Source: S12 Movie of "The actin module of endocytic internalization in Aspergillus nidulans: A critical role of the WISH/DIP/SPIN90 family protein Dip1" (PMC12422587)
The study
The authors use fluorescent reporters that bind filamentous actin (F-actin) to film living hyphae, the tubular cells that grow at their tip, and test what individual actin and endocytosis proteins do there.

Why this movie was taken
It is part of the basic description of F-actin structures in hyphal tip cells; no mutation or drug is mentioned for it. The cell expresses Lifeact, an F-actin-binding peptide, fused to a fluorescent protein (GFP in the movie caption, tdTomato in the matching figure legend; which is correct is unsure). In this fungus Lifeact is used to show cortical endocytic patches, the collar of patches behind the tip, cables, and a spot at the apex (the Spitzenkörper). One panel, inverted grey: darker means more signal. The tip appears to be at the right. One frame per second (x, y, t series); printed clock, read as min:s, 00:00 to 01:59. No scale bar.

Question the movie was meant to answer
Where do elongated F-actin structures in the tip cell come from, and what happens to them over time?

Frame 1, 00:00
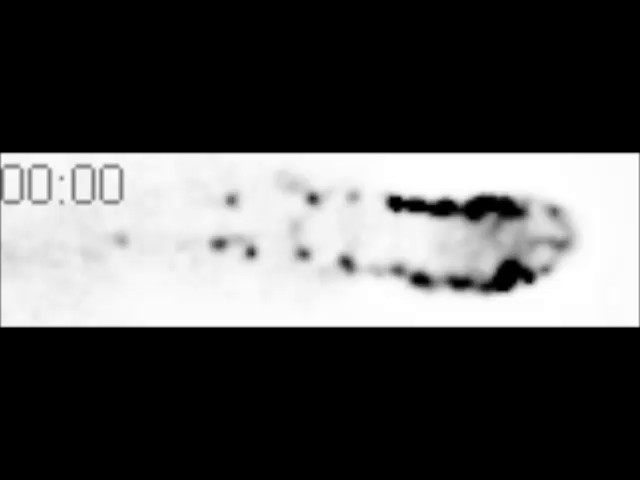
This hypha grows by adding membrane and wall at its apex and recovering membrane just behind it, and F-actin serves both jobs. In A. nidulans and related fungi, formin-nucleated cables guide myosin-V-driven secretory vesicles to the Spitzenkörper, the vesicle cluster at the apex. Arp2/3-branched actin instead assembles in cortical patches that pull endocytic vesicles inward, each patch lasting seconds to tens of seconds. Patches crowd into a subapical collar, which retrieves excess membrane and polarity cargo before it drifts away from the tip and so allows it to be sent back there.

Lifeact shows the cell organised this way now. F-actin is heavily concentrated along both flanks behind the dome, as expected for a collar cut in optical section, though the signal is too saturated to separate its patches. Farther back, isolated cortical patches suggest sparser endocytosis. The dome itself holds little F-actin: a faint apical focus, probably at the Spitzenkörper, a thin strand running back from it, and two small flank spots. Weak strands also extend inward from the collar.

These strands are probably cables, but one frame cannot show whether they grew from the apex, arose at the collar or drifted into focus. Following them second by second tests their origin and fate.

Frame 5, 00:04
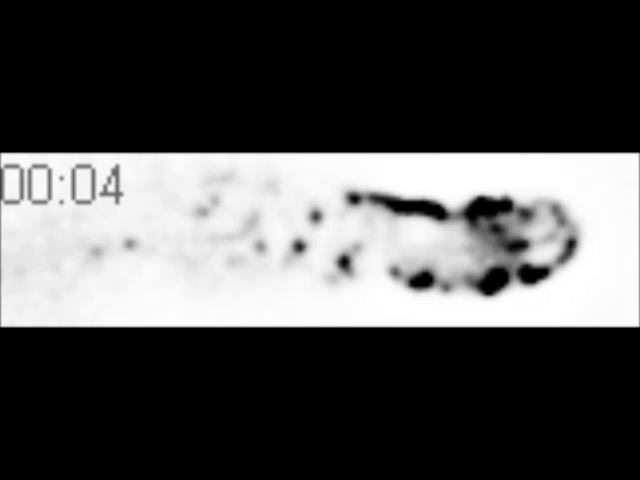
F-actin is being rebuilt within seconds in both the dome and the collar. Lifeact signal strengthens along the dome cortex until it forms a nearly continuous arc through the apex, so filaments are accumulating there, probably through formin-driven assembly at the tip, though filaments moving into focus could contribute.

Behind the apex, a faint strand angled toward one flank gives way by 00:03–00:04 to a short, dense, elongated body inside the cytoplasm. This could be a cable bundling or condensing locally, or an actin-coated endocytic structure moving inward. A smaller spot also separates inward from the opposite collar flank, favouring a collar source for that spot.

At the rear of that same flank, a thin strand appears by 00:01, linking the collar to a nearby weak patch. Strand and patch then strengthen, making the earlier beaded collar edge smooth and elongated. Either end could be its source. Farther back, patches fade, shift and appear, consistent with rapid endocytic turnover, though focus also matters.

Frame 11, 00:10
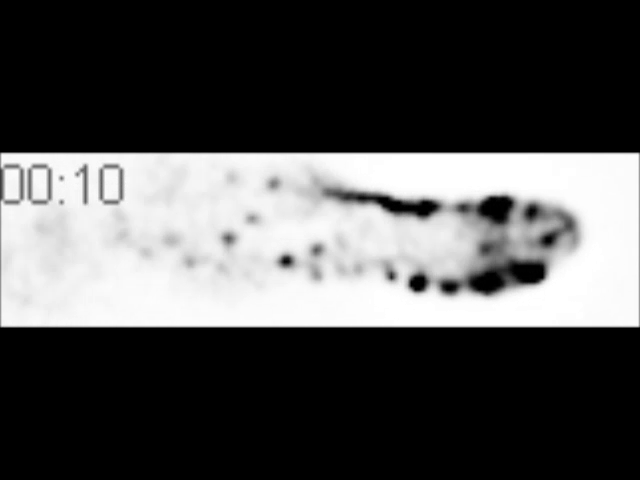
The tip cell exchanges its cortical F-actin arc for a filament bundle running into the cytoplasm. The arc evens out by 00:06, then breaks down, mostly along one side of the dome. At 00:07 a thin strand joins a focus at the apex to the dense body behind it. By 00:08 that body is no longer distinct and the strand itself is thicker; by 00:10 Lifeact is concentrated in a short, dense focus close behind the apex, still linked to the dome cortex. The dense F-actin therefore shifts forward, which argues against my idea of an endocytic structure moving inward. A cable from apical formins, shortening or bundling toward the tip, fits better, but the strand appeared too fast to show which end grew.

The rear collar strand extends farther from the tip as a tapering, transiently beaded tail, so collar F-actin can probably elongate backward, by polymerisation or by patches linking up. On the opposite flank a weak collar spot strengthens, suggesting patch assembly.

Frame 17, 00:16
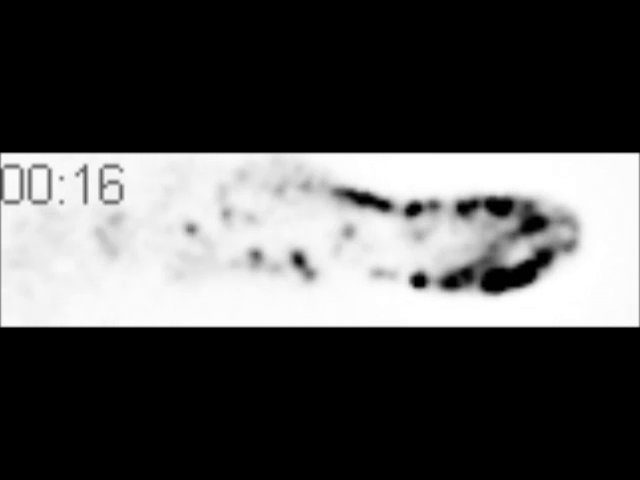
F-actin now moves from the apex toward the collar. The dense focus lengthens into a short rod against the dome by 00:12, then tilts and travels back along one flank until, at 00:16, it sits beside that flank's collar. Lifeact stays strong along the way, so this looks like one bundle formed at the tip and carried rearward, perhaps by cortical flow or myosin, rather than a cable shortening forward as I suggested. Faint strands across the cytoplasm resolve by 00:15; at 00:16 one links the bundle to the opposite collar, probably as a cable.

That opposite collar lengthens too: two dense bodies become bridged at 00:11, then form a continuous band whose front tapers toward the apex by 00:14–00:15. New filaments probably join existing patches, so elongated F-actin can apparently also arise at the collar.

The rear strand shows one fate: from 00:12 it separates into bead-like pieces, leaving a shorter segment. Severing or disassembly could do this, as could patches along it becoming exposed.

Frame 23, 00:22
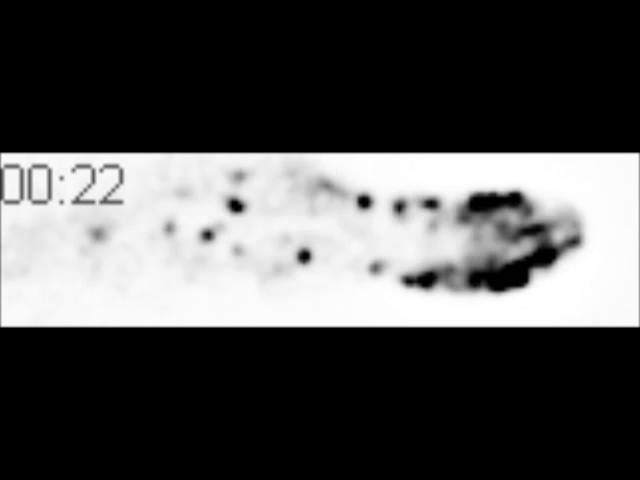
The bundle that came from the tip does not simply become part of the collar. It broadens against the flank at 00:17–00:18, as if docking or gaining filaments there. From 00:20 it narrows, realigns toward the apex and keeps only a thin link to the collar. By 00:22 that link is almost gone and a thinner, weaker rod lies in the cytoplasm, so it is probably disassembling or unbundling, though tilting out of focus could also thin it. The strand crossing to the opposite collar fades by about 00:18, a lifetime of seconds.

The collar beside the bundle makes its own elongated structure: separate patches fuse into a continuous bar by 00:19–00:21, possibly fed by filaments from the bundle. The opposite band reaches the dome cortex by 00:22.

The rear strand meets a clearer fate, beading at 00:19 and leaving a compact patch with a faint tail. Severing, perhaps by cofilin, fits, with the longer-lived patch remaining. Farther back, patches brighten and fade within seconds, like endocytic sites.

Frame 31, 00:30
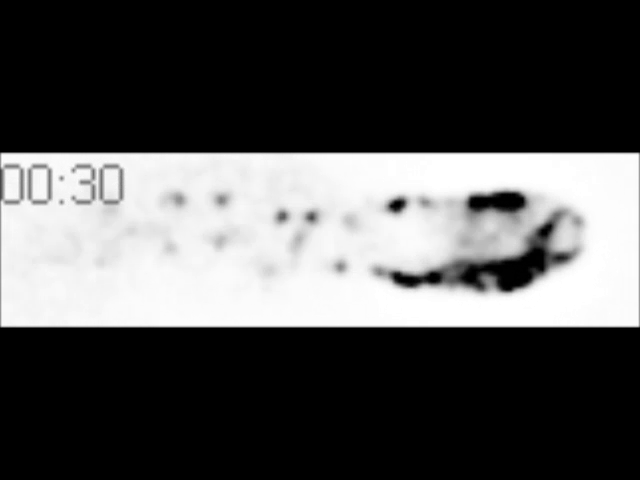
The tip rod does not simply disassemble, as I suggested; F-actin in the dome is rebuilt into a cable bridging apex and collar. By 00:25 it is short, dense and curved toward the opposite collar from the one where it docked. It then tilts and lengthens, spanning from the dome cortex by 00:27–00:29 and joining that collar at 00:30. Formins at the apex probably feed it, but pivoting of the old rod, or a fresh cable replacing it, would look similar at this frame rate.

The receiving collar elongates backward too: separate rear patches join it as a nearly continuous band with a thin tail. The other collar stays a compact bar while its inward wisps fade, so it is the more stable structure here.

Far behind the tip, two patches are already linked at 00:24, form a short rod at 00:26 and condense to one spot by 00:27, which is almost gone at 00:30. Elongated F-actin can therefore also appear away from tip and collar, probably from patches, and last only seconds.

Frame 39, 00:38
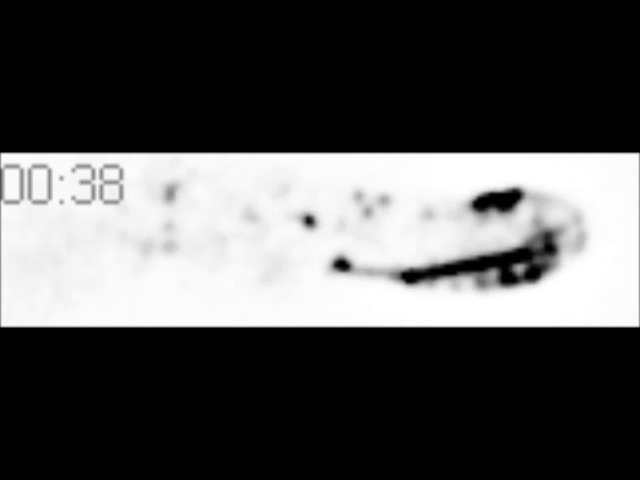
The tip cell now has one long F-actin cable distinct from the collar. During 00:31–00:32 a straight bundle about 1.5 hypha widths long separates from the cortical patches beside it, so some of what I called backward collar elongation at 00:30 was probably this cable overlapping the collar. So much length in about two seconds is hard to explain by growth from one end; it more likely bundled in place or moved into view. Its front curves into the dome strand at 00:31–00:32, so it touches apical F-actin from the start. A weak junction between front and rear segments persists until 00:35 and is filled by 00:37, which favours joining of apical and subapical filaments.

Diffuse Lifeact between the two collar flanks falls by more than half from 00:30 to 00:38. Loose filaments there may be gathered into the cable, though focus could contribute.

The tapering tail links to a rear patch that strengthens from 00:33, so the patch may anchor or feed the cable. In front, the dome strand breaks into a focus and faint filaments, while the cable persists.

The opposite collar shortens only slightly. Farther back, two patches converge by 00:34, form a short body at 00:35 and condense into a spot, repeating the earlier brief merger.

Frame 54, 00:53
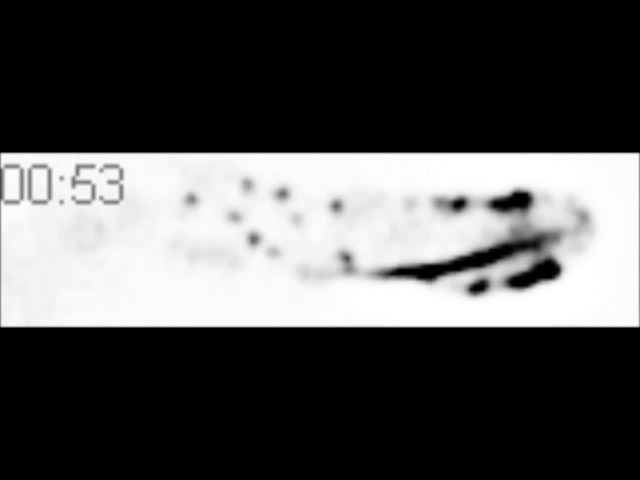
The long cable is now a maintained structure. It stays dense for the full 15 s while many patches appear and fade around it, so crosslinking or continued filament supply probably stabilises it. The rear patch I proposed as an anchor stretches toward the tail at 00:40, detaches and is nearly gone by 00:48, so it is not needed to keep the cable. The tail itself stays, and from about 00:46 to 00:53 a row of small spots continues its line farther back, perhaps patches strung along a filament too thin to see.

The cable's front touches the neighbouring collar at about 00:43, then separates from 00:48 and swings inward, ending as a thin taper toward the apex. Strands from it reach the dome at 00:40–00:42, most clearly at 00:42 where one ends in a small apical spot, and again at 00:46. This fits intermittent feeding by apical formins, though focus could also hide a steadier link.

The collar renews itself in a different way. Beside the cable, separate bodies consolidate into a bar and a patch strengthens behind it. On the opposite flank a patch builds from 00:43 to 00:48 and persists, fitting new Arp2/3 assembly at an endocytic site. None of these patches visibly grows into a cable.

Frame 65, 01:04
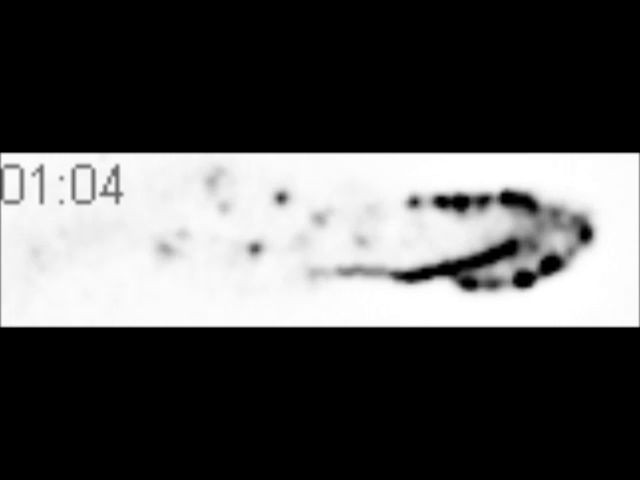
The long cable is being trimmed at its apical end while F-actin builds up afresh at the apex. At 00:55 a focus sits just ahead of the cable, and by 00:57–00:58 a thin, partly beaded strand joins the cable to an apical spot. That link is mostly lost by 01:00, which supports brief rather than steady feeding by apical formins. The cable's front taper fades and its dense part ends bluntly farther from the dome by 01:04, so filaments there are probably severed, depolymerised or unbundled, though tilting out of focus could contribute. The thin rear tail persists.

From 01:02 the apical spot becomes dense and joins beaded cortical signal around the dome, perhaps renewed assembly at the Spitzenkörper.

The collar bar beside the cable splits into round patches by 01:00, and a weaker one appears between them by 01:02. My "consolidated" bar was therefore probably crowded endocytic patches rather than one continuous structure. The opposite collar, now beaded and curving toward the apex, looks similarly patch-built.

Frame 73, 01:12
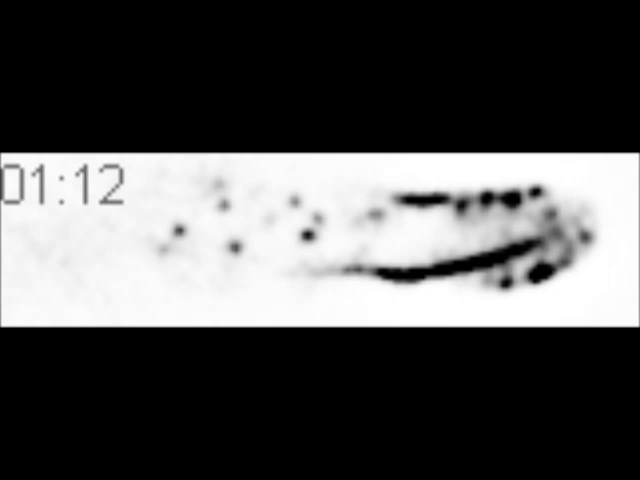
The long cable regains its apical end, so the trimming I described at 01:04 was a pause or partial loss rather than the start of disassembly. By 01:07 a short, kinked F-actin extension joins its blunt front; this weakens by 01:09, and a new taper points toward the apex at 01:12. The dense part also reaches farther back from 01:05, as the rear tail thickens beside it, so filaments are probably being added or bundled at both ends. The apical spot weakens as the front first extends, which fits filaments passing from tip to cable, though the two may be unconnected.

The collar patches turn over meanwhile. Beside the cable, rear patches fade and two front ones meet by 01:09 and form one large body by 01:11, perhaps by merging or overlapping. On the opposite flank, a weak rear spot strengthens, joins its neighbour and becomes a smooth bar by 01:12, while a new patch appears in front. This bar again favours elongated F-actin arising at the collar, although crowded patches could look alike.

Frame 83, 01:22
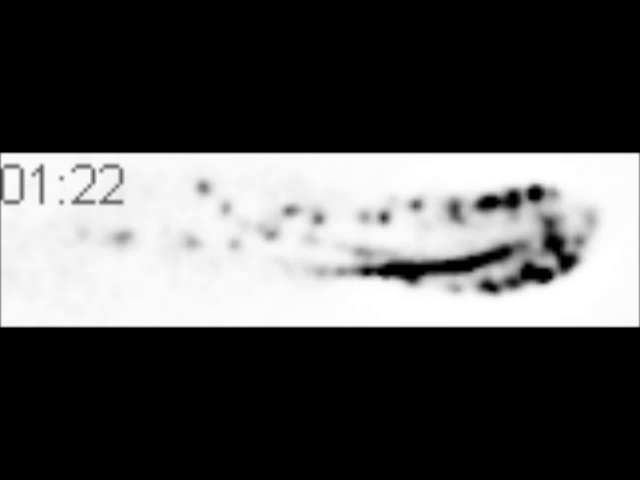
The smooth collar bar opposite the cable is short-lived: by 01:14 F-actin there has resolved into two patches, with a faint strand just behind them that fades by about 01:19. A short bundle probably overlay the patches and then slid rearward, unbundled or left focus, so my suggestion that it arose from the collar is weakened. Just ahead, one patch strengthens by 01:15, stretches inward by 01:19–01:20 and weakens by 01:22, which fits actin driving endocytic internalisation before disassembly.

The long cable, by contrast, persists. Its front reaches the apical spot directly at 01:13, retracts within about a second, and reaches the apex again at 01:17 through a branched link, so these connections are brief and repeated. F-actin then concentrates into a dense node between apex and cable by 01:19–01:20, and this becomes a thick, beaded arc meeting the cable-side collar at 01:22. The cable's front thins again, so this apical actin may be feeding the collar rather than the cable, or be new local assembly. At 01:22 a thin strand diverges from the cable's rear, either peeling away or joining.

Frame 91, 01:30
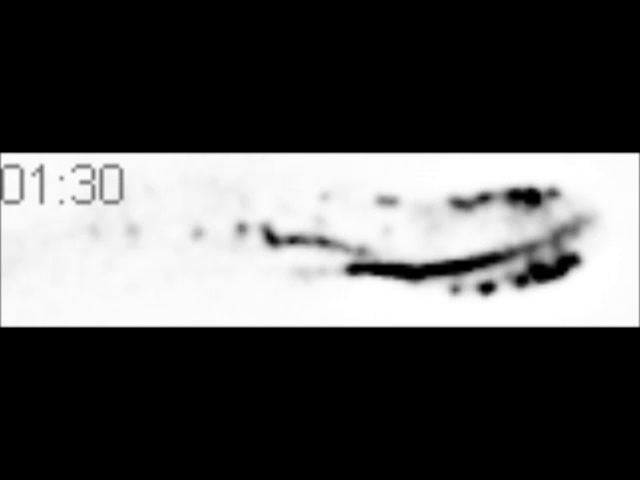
The tip cell forms a second, thinner cable behind the long one, and this cable moves away from the tip even as it forms. The strand that diverged at 01:22 strengthens beside the long cable's rear, and by 01:24 a faint extension already reaches a cortical patch that was there before. Its dense middle slides back by more than half a hypha width by 01:30. At 01:26 gaps open at both its ends, but by 01:29–01:30 strand and patch form a continuous, kinked filament bundle, densest at the patch end, while its front stays thinly joined to the long cable. Filaments peeling or growing from the long cable and carried rearward fit this, and patch actin may contribute. The strand appeared within about two seconds, however, so tilting into focus remains possible.

At the apex, the thick arc thins from 01:23 and is nearly gone by 01:27. The long cable's front then extends through diffuse signal and tapers to the apex by 01:30, so the arc was transient and its filaments may have been reorganised into the cable rather than only feeding the collar, as I suggested.

The collar persists through turnover: beside the cable, a short curved body at 01:23 condenses into one round patch by 01:25, while an opposite patch stretches into a weaker, wavy strand.

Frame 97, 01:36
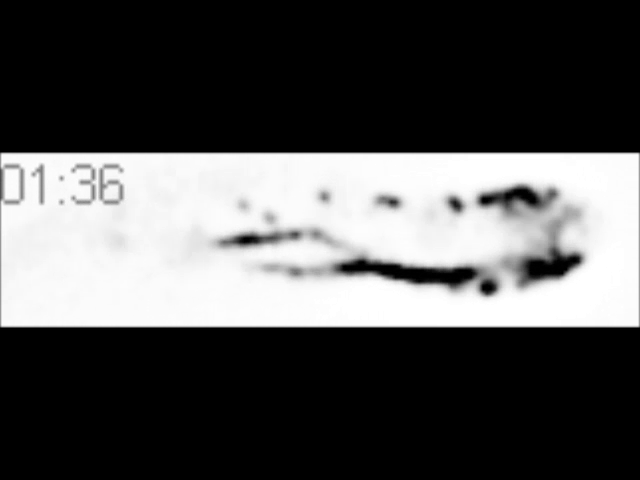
The long cable loses its apical connection again while F-actin in both cables extends away from the tip. Its front taper thins from 01:31 and shortens steadily to a blunt end by 01:36, leaving diffuse Lifeact and faint branched strands in the dome. Its rear tail meanwhile strengthens and reaches farther back. The front recedes much more than the dense rear advances, so simple sliding cannot explain this; front severing or disassembly, perhaps with some rearward transport, fits better. The front also swings toward the cortex, so tilt could contribute.

The second cable separates from its rear patch at 01:32 and extends past it, straightening into a tapered bundle by 01:36 as the patch fades. My suggestion at 01:30 that patch actin joined this cable is therefore weakened: they probably overlapped or touched briefly. Its thin front link to the long cable persists, favouring an origin there.

The opposite collar releases or uncovers a rear patch by 01:35, while a round patch beside the long cable persists.

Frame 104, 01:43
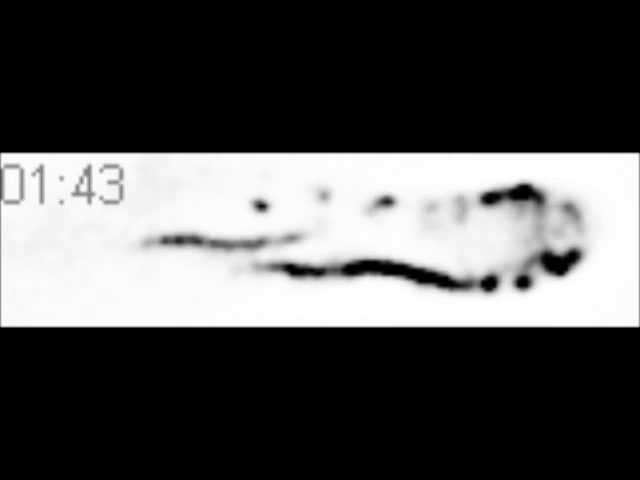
The second cable becomes independent and moves away from the tip. Its thin link to the long cable fades by about 01:40, then its front recedes while its rear advances farther, so it is probably carried rearward, perhaps by myosin or cortical flow, while also lengthening by polymerisation or filament sliding. It thins and becomes wavy, which fits looser bundling or lower tension. No patch is visible at its advancing end, further weakening a patch source.

The long cable again gains F-actin at its rear: its weak tail fills in from 01:40 as a dense segment. Its front no longer retreats but narrows, and by 01:41–01:43 a faint strand passes the collar patches toward the dense apical body, another possible apical supply route.

Beside it, F-actin separates from the base of that apical body at 01:37–01:38 and strengthens into a round patch by 01:42, probably Arp2/3 assembly at a new endocytic site. Its older neighbour persists. Far back, another patch builds as others fade.

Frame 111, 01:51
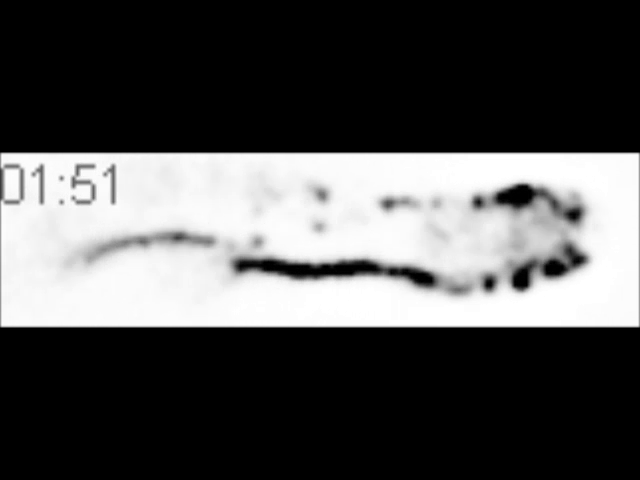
The tip cell shifts F-actin in both cables away from the apex. The second cable's front and rear move rearward by similar distances, with little change in length. Transport therefore explains this interval better than the continued lengthening I suggested at 01:43. It also bows and weakens, consistent with slackening, filament loss or tilt. A spot at its front from 01:45 stays behind as the cable leaves, so it is probably a patch in brief contact rather than the cable's source.

The long cable's dense rear advances, filling in strongly by 01:49, while its front thins to a weak, wavy link toward the collar. The two shifts are now comparable, so sliding is possible, but its bends stay nearly in place, also allowing assembly behind and loss in front.

Near the apex, the dense body resolves into patch-like bodies with short forward extensions. Across the dome, a faint spot strengthens and links to the opposite collar, suggesting renewed cortical assembly. Farther back, one patch fades over several seconds, as expected for endocytic actin disassembly.

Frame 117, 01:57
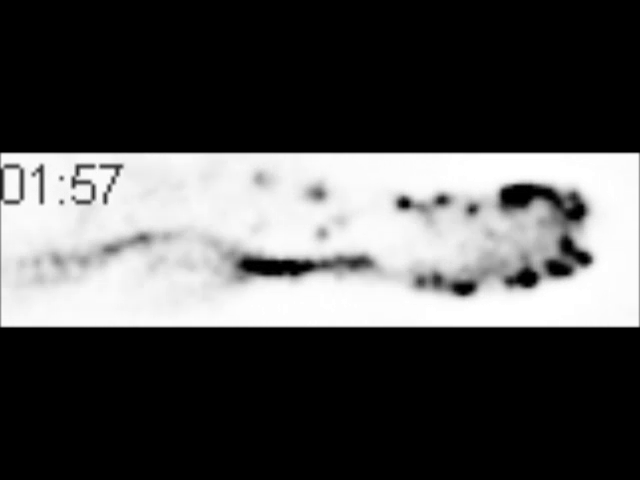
The long cable now breaks down from its apical side, showing the fate of even a persistent F-actin bundle. Its front pinches into beads from 01:52. The frontmost bead separates from the retreating cable by about 01:56, keeping only a faint link, then weakens into two spots. The dense rear stays nearly in place while the front half thins, so sliding, which I left possible at 01:51, does not explain this interval. Severing and depolymerisation, perhaps by cofilin, fit better, though tilt could contribute.

The second cable loses its compact form instead: its rear spreads into faint, beaded filaments farther from the tip as its middle weakens, so it is probably unbundling.

Cortical F-actin persists meanwhile. A spot appears in the old cable–collar link at 01:52, and the collar patch ahead moves back to join it by 01:55. Opposite, separate patches strengthen and the dense collar body extends toward the apex. Collar patches are therefore maintained as the cables come apart.

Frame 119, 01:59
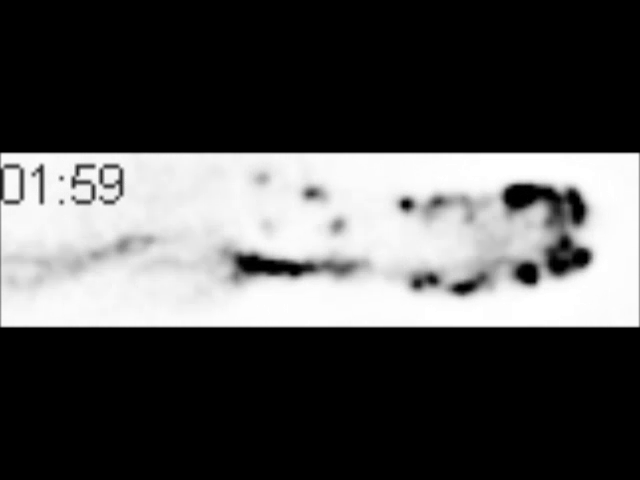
The long cable keeps losing F-actin from its apical side: its front segment, still distinct at 01:58, is weak by 01:59. The dense rear keeps most of its signal, reaches slightly farther back and frays at its end, so filaments are probably loosening there while severing or depolymerisation removes the front. The second cable fades further and its link to the long cable is gone, continuing its unbundling, though tilt could add to this.

Near the apex, an elongated body separates into two round patches by 01:58, and the inner one joins a neighbour by 01:59, so this was probably crowded endocytic patches rather than a nascent cable. Cable-side patches strengthen, while one opposite stretches and weakens, fitting turnover.

Over the whole movie, elongated F-actin is preceded by apical assembly, by rearward extension of the collar (00:01–00:10), and by divergence from an existing cable. None of these shows where filaments were nucleated. Fates include rearward movement, beading, fraying and loss from the front; the long cable has not fully disassembled when recording ends.

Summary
The hypha keeps two F-actin systems near its tip: cortical endocytic patches, crowded into a subapical collar, and elongated bundles inside the cytoplasm. At 00:00 Lifeact was concentrated in the collar, with little F-actin in the dome. One collar then lengthened rearward through a nearby patch (00:01–00:10); this strand separated and beaded by 00:19. A dense bundle near the apex (00:08–00:16) moved back to that collar's flank, thinned by 00:22 and gave way to a strand bridging apex and collar by 00:30. A long cable became distinct at 00:31–00:32 as diffuse F-actin between the collar flanks fell. It stayed recognisable to the end, with brief links to the apex (such as 00:42, 00:57, 01:13, 01:17 and 01:30). A second cable diverged from its rear at 01:22, moved steadily away from the tip, separated by about 01:40 and frayed. The long cable lost its front from 01:52. Patches appeared, stretched and faded throughout, so the collar persisted while its contents changed. The movie labels no nucleator, but this study's formin-mutant movie (sepA1 at 37 °C) shows patches without elongated bundles, so formins probably build the bundles and Arp2/3 the patches.

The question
Partly answered. Three sources are seen: dense F-actin near the apex that moved back (00:08–00:16), a strand that lengthened from the collar and broke away (00:01–00:20), and a second cable that diverged from the first (01:22–01:36). The long cable's own birth is unclear: it emerged along the collar within about two seconds, already joined to the dome strand, and its apical and subapical segments then joined. Later collar bars resolved into patches (01:00, 01:14), so collar origin is plausible but not proven. Another movie of this study is captioned as a bundle ("worm") originating at a patch, in a mutant.

Fates are clearer. Early bundles lasted seconds to about 20 s, whereas the long cable persisted over 80 s. Its dense rear ended about 1.5 hypha widths farther back, mostly after 01:42, while its bend stayed nearly in place, so filling in behind contributed. It then lost its front. The second cable travelled back at about one hypha width per 12 s and unbundled. Severing, disassembly and tilt out of focus cannot be fully separated.

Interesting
1. The long cable outlasted the early rods many-fold. Crosslinkers such as fimbrin may protect it. Tropomyosin is a weaker candidate: this study reports it absent from worms and from cables that do not originate at the Spitzenkörper. Lifeact itself could stabilise filaments; strong Lifeact-GFP expression in this fungus cut cable elongation to about 16% of the rate seen with tropomyosin [PMC4860496]. I am fairly sure of the persistence, not the cause. Image tagged fimbrin and tropomyosin with a second F-actin probe, and repeat with lower Lifeact expression.

2. The second cable moved rearward steadily, like the basipetal worms in this study's other movies, while the long cable shifted with little movement of its bend. Myosin pulling, cortical flow or assembly pushing from the front could do this. I am confident of the displacement, moderately of true transport. Photobleached marks, fast z-stacks and conditional myosin mutants would separate transport from turnover.

3. Cables and patches may compete for actin monomers, as formin and Arp2/3 networks do in fission yeast, but this movie supports it only weakly. Display contrast rose by about a third from 01:43 to 01:59. Allowing for that, the cable lost signal and the opposite collar gained a little, but the cable-side collar near the tip did not gain. Confidence is low, since saturation and focus also confound this. Measure both networks in unsaturated z-stacks at fixed contrast while inhibiting Arp2/3 or inactivating the formin.

